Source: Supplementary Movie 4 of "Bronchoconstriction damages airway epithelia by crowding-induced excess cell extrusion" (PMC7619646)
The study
The authors use living lung slices from mice, unprimed or immune-primed with ovalbumin or house dust mite (HDM) to model asthma, and live mice. They give methacholine (MCH), a drug that makes the airway smooth muscle encircling the epithelium contract, and examine how the airway epithelium responds.

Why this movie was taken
It is part of the basic description of MCH responses in ex vivo slices, alongside movies of an unprimed control and of other primed airways. This one shows a large airway from an HDM-primed mouse treated with 0.5 g/mL MCH for 15 min. Single greyscale panel, apparently transmitted brightfield (stated for a companion movie), with no fluorescent marker. The printed clock (min:sec) runs from 00:00 to 14:40; 41 frames, so about 22 s apart if evenly spaced. Red arrowheads were added by the authors to point out cells in the epithelium. A white scale bar is drawn; its length is not stated for this movie. The exact HDM priming schedule is not given.

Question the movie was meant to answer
How, if at all, do the epithelial layer and its individual cells change in a large primed airway during MCH treatment, and when?

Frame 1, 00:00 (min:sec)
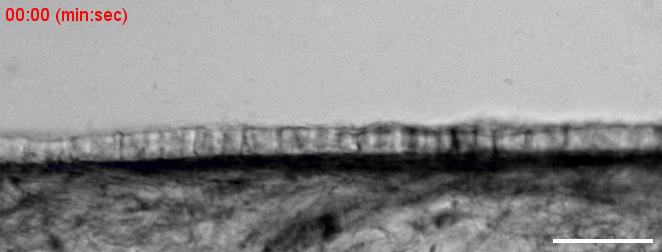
The airway wall lies in profile: an epithelium one cell deep separates the open lumen from a dense subepithelial band, which probably combines basement membrane, matrix and the smooth muscle that encircles the airway, with fibrous connective tissue beneath. In mouse conducting airways this epithelium is mostly ciliated and secretory club cells, joined by apical junctions and anchored basally. It keeps a sealed barrier and moves mucus, and it loses surplus cells by extrusion, in which neighbours squeeze a cell out without opening a gap. HDM priming typically adds inflammation and mucous cells, but without markers I cannot identify cell types here.

Methacholine acts on muscarinic receptors, mainly M3, raising muscle calcium and driving actomyosin contraction. As the ring shortens, the same cells must fit a smaller circumference, so they may become taller and narrower, buckle into folds, or be forced out. The movie tests which of these happens, and when.

For now the epithelium looks intact and little compressed: upright cells with visible lateral borders stand side by side on an almost straight base, and the wall shows no deep folds. The apical surface bulges only slightly in places, and no cell has clearly left the layer. The fuzzy apical edge could be cilia, though that is uncertain. The muscle has probably not yet shortened much.

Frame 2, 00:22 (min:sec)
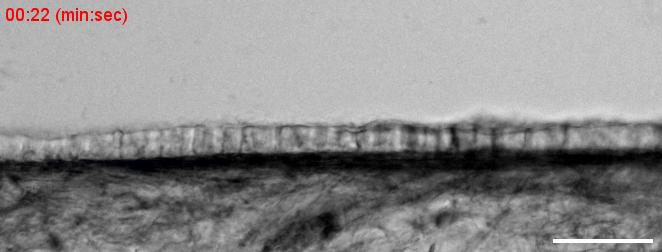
The epithelium has not yet been measurably compressed. The same lateral borders can be matched one for one with the first frame, their spacing is essentially unchanged, and the cells are no taller or narrower. If muscle had pulled the wall together along the direction in view, neighbouring borders would have drawn closer or the base would have begun to buckle, and neither is visible. This does not rule out contraction, because airway muscle winds around the tube in helical bundles (PMC8505749). In a wall cut lengthwise, most of its shortening would run out of the plane; the plane of this cut is not known.

The wall sits very slightly nearer the lumen, and the fibrous texture beneath it looks a little different. That could be the first tension in the muscle, but a small shift or refocus of the slice would look the same. The fuzzy apical patch over a few cells stands slightly prouder, which could be moving cilia, surface material or the first apical bulging. The cells beneath it keep their basal contact, so this is not extrusion. Drug diffusion and the rise in muscle calcium probably still precede any large force.

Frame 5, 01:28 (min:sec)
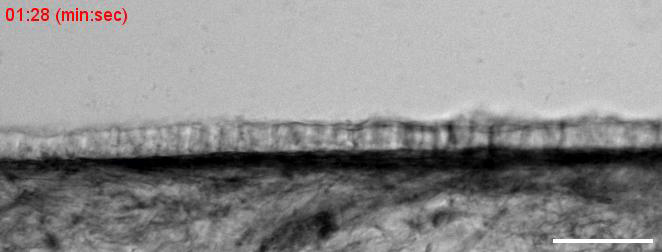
The epithelium begins to bulge apically before it carries any visible compression. At two sites, the fuzzy patch and a stretch further along that began flat, the apical surface rises slowly over these 66 seconds, until at the further site a pair of low humps stands about a fifth of a cell height above its starting level. Every cell I can trace still spans the layer from base to lumen and the epithelium beneath each hump stays continuous, so no cell is leaving. Cilia or mucus could add to the outline, but a steady rise over the same cells fits apical swelling or an early upward push better.

The lateral borders keep their spacing to within a few per cent and the base remains nearly straight, so the layer is not being shortened along the wall. The whole wall slides along its own length by about an eighth of a cell height, with a smaller movement toward the lumen. Epithelium and deeper tissue slide together, which fits slice drift or a distant pull better than contraction beneath these cells. Some borders look softer, which a small focus change would explain.

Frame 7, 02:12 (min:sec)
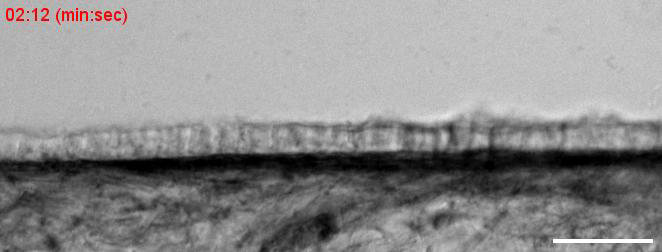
The epithelium keeps bulging slowly at the same few sites, with no sign of shortening along this stretch. The humps at the middle and further sites gain a little more height over these 44 seconds, although the wall beneath them settles back very slightly from the lumen. The tissue is therefore not simply carrying them, and cells pushing or swelling apically explains them better than cilia or surface material alone.

The strongest lateral borders nearly keep their spacing, the cells between the humps are no narrower, and the base stays nearly straight. Each cell I can follow still reaches from base to lumen, so none is yet being extruded.

The wall's reversal weakens the idea of a steady muscle pull and favours slice drift or relaxation. Either methacholine has raised little force in this muscle, the thick wall of a large airway is resisting it, or the muscle is shortening around the airway, out of this plane; these frames cannot separate these.

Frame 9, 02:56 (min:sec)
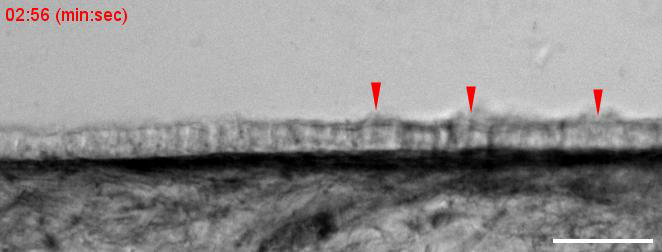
The epithelium is now bulging at three places that the authors' arrowheads single out, each where the apical surface was already rising in low humps. The further gain over these 44 seconds is small, clearest at the third site, which began flat and now stands about a third of a cell height above its starting level. The authors treat these sites as cells worth following, and the slow rise fits apices being pushed up by their neighbours or swelling.

No cell has rounded up or detached, and the layer beneath each hump stays continuous down to the dense band. The borders flanking the middle and third sites have drawn together by only a few per cent since the start, which is at the edge of what can be trusted, and the base stays nearly straight.

If these cells are later extruded, their rise before any visible shortening of the wall would suggest that they were already weakly held or locally crowded, perhaps because of HDM priming, but that is a guess.

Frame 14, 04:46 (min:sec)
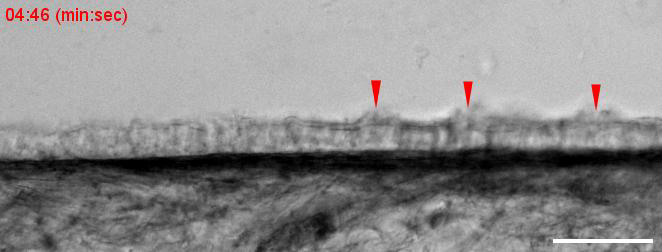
The epithelium's apical response is spreading beyond the marked sites. Over these 110 seconds the first and middle humps rise further, and at least two unmarked cells before the first site push small rounded caps above the apical line. Beneath one cap a dark cell body still reaches into the lower half of the layer, so this looks like a whole cell beginning to move apically rather than mucus settling on top.

No cell has detached. The epithelium beneath each marked hump remains continuous with the dense band, and the base stays straight. The borders on either side of the third site have moved closer, to about 7% nearer than at the start, and those around the middle site by about 4%, while the cells between the first two sites have spread by about a tenth. That pattern suggests neighbours moving in beneath the rising cells rather than the whole wall shortening. Borders elsewhere have softened, which suggests slight tilting or defocus, and some apparent border movement could come from that.

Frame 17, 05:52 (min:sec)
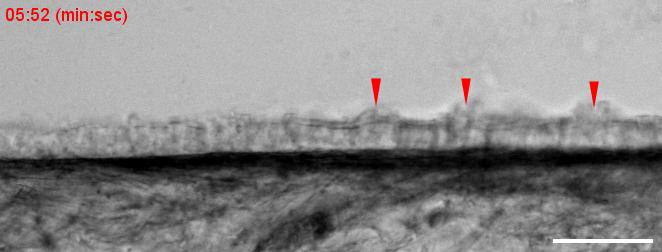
The epithelium's apical push speeds up at the third marked site, where rounded cell material nearly doubles its height above the apical line in 66 seconds, to roughly four fifths of the layer's own thickness. The first site now has a smoother, dome-like outline and the middle one stands a little taller, while the layer between them stays low. Sustained outward growth makes flicker or beating cilia unlikely and favours extrusion or apical swelling, though adherent mucus remains possible.

Two unmarked cells before the first site join in. One now carries a rounded head on a narrow neck; the other is drawn out into a drop, its dark body still inside the layer and its cap above the apical line. Both shapes fit cells being squeezed upward.

At the first site, the dark apical line still runs beneath the dome. The protrusion may therefore be apical cytoplasm bulging above the junctions, or a cell at another depth in the slice. No cell has detached. The cells between the first two sites continue to spread, slightly, and the base remains straight, so the wall is not shortening along its length; material is being redistributed toward the protrusions.

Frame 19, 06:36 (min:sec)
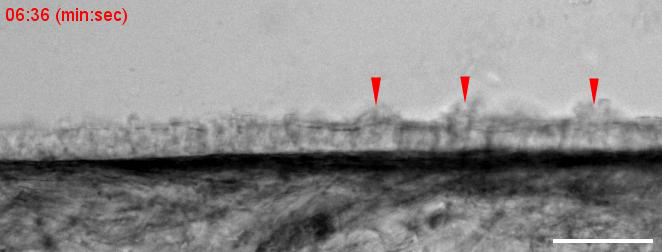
The epithelium keeps pushing upward over these 44 seconds. The third protrusion gains about another sixth of a cell height while the wall beneath it settles slightly away from the lumen, so the wall is not carrying it. The clearest single cell is an unmarked one before the first site: its dark, drop-shaped body now runs from mid-layer to well above the apical line, with its narrow end pointing down. This is the shape expected of a cell being squeezed out apically, although its lower end cannot be resolved well enough to say whether it has left the base.

At the first site, the apical line beneath the dome fades and breaks up in steps while the same line over the adjacent cells stays distinct. General defocus would not spare the neighbours, so this apex is probably tilting or being remodelled, or moving out of the focal plane. Loss of its junctions cannot be inferred.

No cell has detached. The borders flanking the middle and third sites edge closer again, to about a tenth nearer than at the start, while the base stays straight. The push is slow rather than a sudden expulsion.

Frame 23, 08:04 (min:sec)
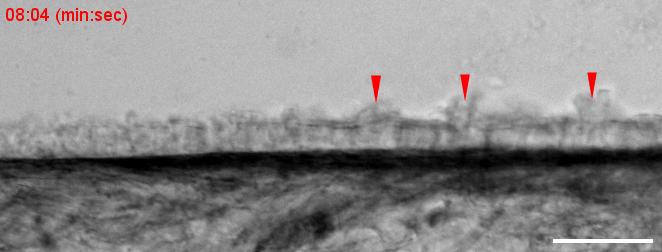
The epithelium is now pushing cell material further into the lumen, most clearly at the third marked site. Its rounded tip rises over these 88 seconds by more than the whole wall's slight creep toward the lumen, and stands as a short column a little taller than the layer is thick. The column is broader than a single cell, so it probably contains several cells or cells from other depths of the slice. The middle site gains less, and the first dome nearly holds its shape. Sustained outward growth favours extrusion or apical blebbing over adherent mucus.

Beside the middle site, the neighbours' dark apical line now reaches further in beneath the protrusion, and the borders flanking it are about 12% closer than at the start. The cells between the first two sites have spread by about a sixth over the same time. Together these fit neighbours closing under displaced material; slight softening of focus may exaggerate it.

The unmarked drop-shaped cell before the first site is rounding at its tip, with a pale waist at the level of the neighbours' apices. No cell has detached and no gap has opened. The base stays straight and distant borders keep their separation, so the wall has not shortened along its length.

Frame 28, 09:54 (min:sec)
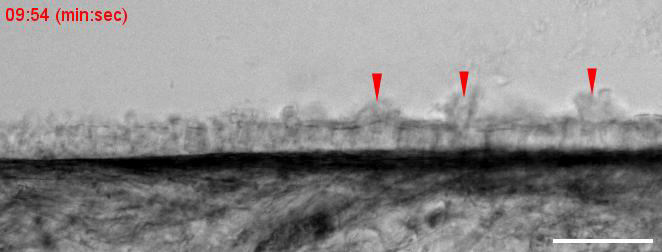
The epithelium keeps pushing material into the lumen, and one unmarked cell before the first site now shows the most complete extrusion-like shape. It has a round head about half a cell height across, standing above the apical line, joined through a pale neck to a smaller dark remnant still inside the layer. Seen after its earlier drop shape, this suggests one cell moving upward through its neighbours, though overlap of bodies at different depths could mimic it. Blurred bodies also appear above the layer between the marked sites, so cells outside the focal plane are probably protruding too.

The middle and third protrusions gain a little more height over these 110 seconds while the base stays almost level. The first dome changes least. At the middle site, one slanting edge of the protrusion can be traced down to the level of the neighbours' apices, so the material is probably still joined to the layer, while its flanking borders draw slightly closer again.

The border beside the first dome stays fixed and the base remains straight. Slow extrusion or apical blebbing both still fit at the marked sites, without shortening along this stretch.

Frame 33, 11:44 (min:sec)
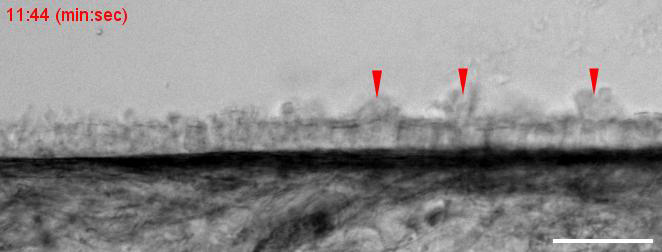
The epithelium's outward push has slowed to near a plateau at the marked sites. Over these 110 seconds the whole wall creeps slightly toward the lumen and carries the protrusions with it, leaving only a small height gain of their own. The third protrusion changes shape more: its tip broadens and its small side lobe looks more continuous with it, as expected if displaced cells or cytoplasm are rounding up, though focus may contribute.

The unmarked cell before the first site completes its move out of the layer. Its head is now a discrete round body above the apical surface, the dark remnant below has faded, and the neighbours' apices run beneath it with no visible gap. That is the clearest sign here of a cell, or a large part of one, leaving while the sheet stays closed. Further along, toward the thin end of the layer, several fainter round bodies also stand clear of the apical line.

A faint arched apical line can still be traced beneath the first dome, so its earlier fading was probably tilt or focus. Its persistence favours material bulging above the junctions, or a cell at another depth, at that site. No marked protrusion has detached, and the base remains straight.

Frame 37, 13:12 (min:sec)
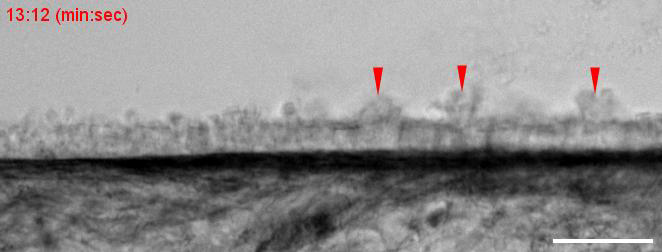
The epithelium has essentially stopped changing shape: over these 88 seconds the three marked protrusions gain almost no height and do not detach, which extends the plateau suggested in the last note. The wall settles back very slightly from the lumen, and the differences left at the protrusion tips are close to frame-to-frame variation. The first dome keeps its rounded outline and shoulder, and the third keeps its broad tip and side lobe. The arched apical line beneath the first dome fades again only as the layer as a whole softens, so focus explains this better than junction loss.

The round body before the first site stays just above the closed apical surface, so it is probably still tethered or stuck there. The borders flanking the middle and third sites have nearly stopped converging, some 15 to 18% closer than at the start, and the cells between the first two sites remain spread by over a fifth. The simultaneous halt of border movement and protrusion suggests the two are coupled, as when neighbours close under leaving cells. In cultured epithelia, neighbours do extend basal lamellipodia that help seal such sites (PMC7810754).

The base stays straight and distant borders keep their separation, so thirteen minutes of methacholine have not shortened this wall along its length.

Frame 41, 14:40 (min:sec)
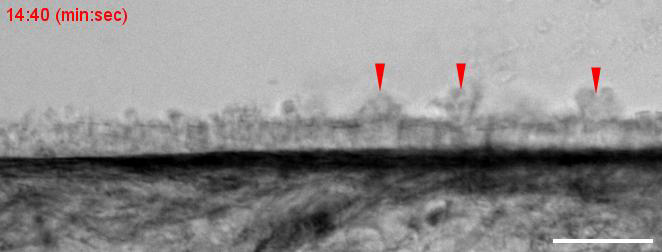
The epithelium ends the recording on the same plateau: over the last 88 seconds the three marked protrusions keep their shapes and move only with the whole wall, which creeps very slightly toward the lumen. Each now stands about as tall above the apical line as the layer is thick, or somewhat taller. Their persistence suggests that the displaced material is still held by the layer, either as stalled extrusion or as stable apical blebs. The round unmarked body before the first site also stays in place just above the closed surface, so leaving the layer has not meant release into the lumen. Whether it is a whole cell or a bleb cannot be resolved.

The borders flanking the middle and third sites no longer move, and the base stays straight. Along this stretch, nearly 15 minutes of methacholine have therefore accompanied slow local protrusion that began within the first 90 seconds, grew fastest between about 4 and 8 minutes and then stalled. The cells beside the protrusions moved in and spread, while the wall neither folded nor shortened along its length. Whether muscle force caused this remains open, since small tension or shortening around the airway, out of this plane, would be missed.

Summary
The epithelium is a one-cell-thick barrier on a dense subepithelial band that probably includes airway smooth muscle. Methacholine makes that muscle contract, which can crowd, fold or expel epithelial cells. At 00:00 upright cells with clear lateral borders formed an almost smooth apical surface. Low humps began rising within about 90 seconds at sites that the authors later marked. From about 04:00 to 08:00 these grew fastest, then slowed and stalled by about 12:00, ending as broad protrusions about as tall as the layer or taller. Meanwhile the segments beneath the middle and third protrusions narrowed by about 15 to 19%, and the cells between the first two sites spread by over a fifth. Unmarked cells responded too: one rose as a cap, became drop-shaped, and by about 11 minutes sat as a round body above a closed apical surface. No body was seen drifting free by 14:40. Distant borders kept their separation, the base stayed nearly straight, and no deep folds or gaps opened. The system therefore showed slow, scattered apical protrusion and probable extrusion, with neighbours closing in, rather than shortening of the whole layer along the wall. Muscle force was not measured.

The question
The movie answers this largely. The layer stays continuous while individual sites protrude from its apical side. Comparing 00:00 with 02:12 shows the onset, 04:46 with 08:04 the main growth, and 11:44 with 14:40 the persistence. The authors' caption describes the arrowed cells as extruding above the monolayer, and the outward growth and converging borders fit. However, without membrane or nuclear markers I cannot show that whole cells leave. The unprimed companion slice given methacholine also gains rounded bodies, without narrowing of its lumen, whereas a smaller primed airway nearly closes over the same 15 minutes. Rounded bodies alone therefore do not prove an effect of priming, and there is no vehicle-only comparison. Softening of the lateral borders may be partly focus.

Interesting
1. Protrusion occurred without shortening along the wall in view. Airway muscle winds around the tube in helical bundles (PMC8505749), so if this large airway was cut lengthwise, the crowding could lie mostly out of plane. I am fairly sure of the in-plane result, but not of its cause. Three-dimensional imaging with vehicle, atropine and a muscle myosin inhibitor would help.

2. The stated dose offers another explanation. At 0.5 g/mL methacholine would be about 2.5 M and strongly hypertonic, whereas other lung-slice work used 0.1 mM (PMC4989902). In cultured kidney epithelium, 15 to 20% hypertonicity alone raised cell shrinkage and extrusion within 15 minutes (PMC12571905). I do not know what concentration reached the cells. An osmolarity-matched control, and methacholine on isolated epithelium, would separate this from muscle force.

3. Borders converged under the middle and third protrusions as these grew, and both stopped together. This suggests neighbours closing beneath leaving cells, which blebbing or mucus alone would not predict. I am fairly sure of the convergence, less so of its meaning, because an apical line persisted beneath the first dome. Membrane and nuclear labels in optical sections, with washout and longer recording, would separate shed cells, anucleate blebs and mucus.

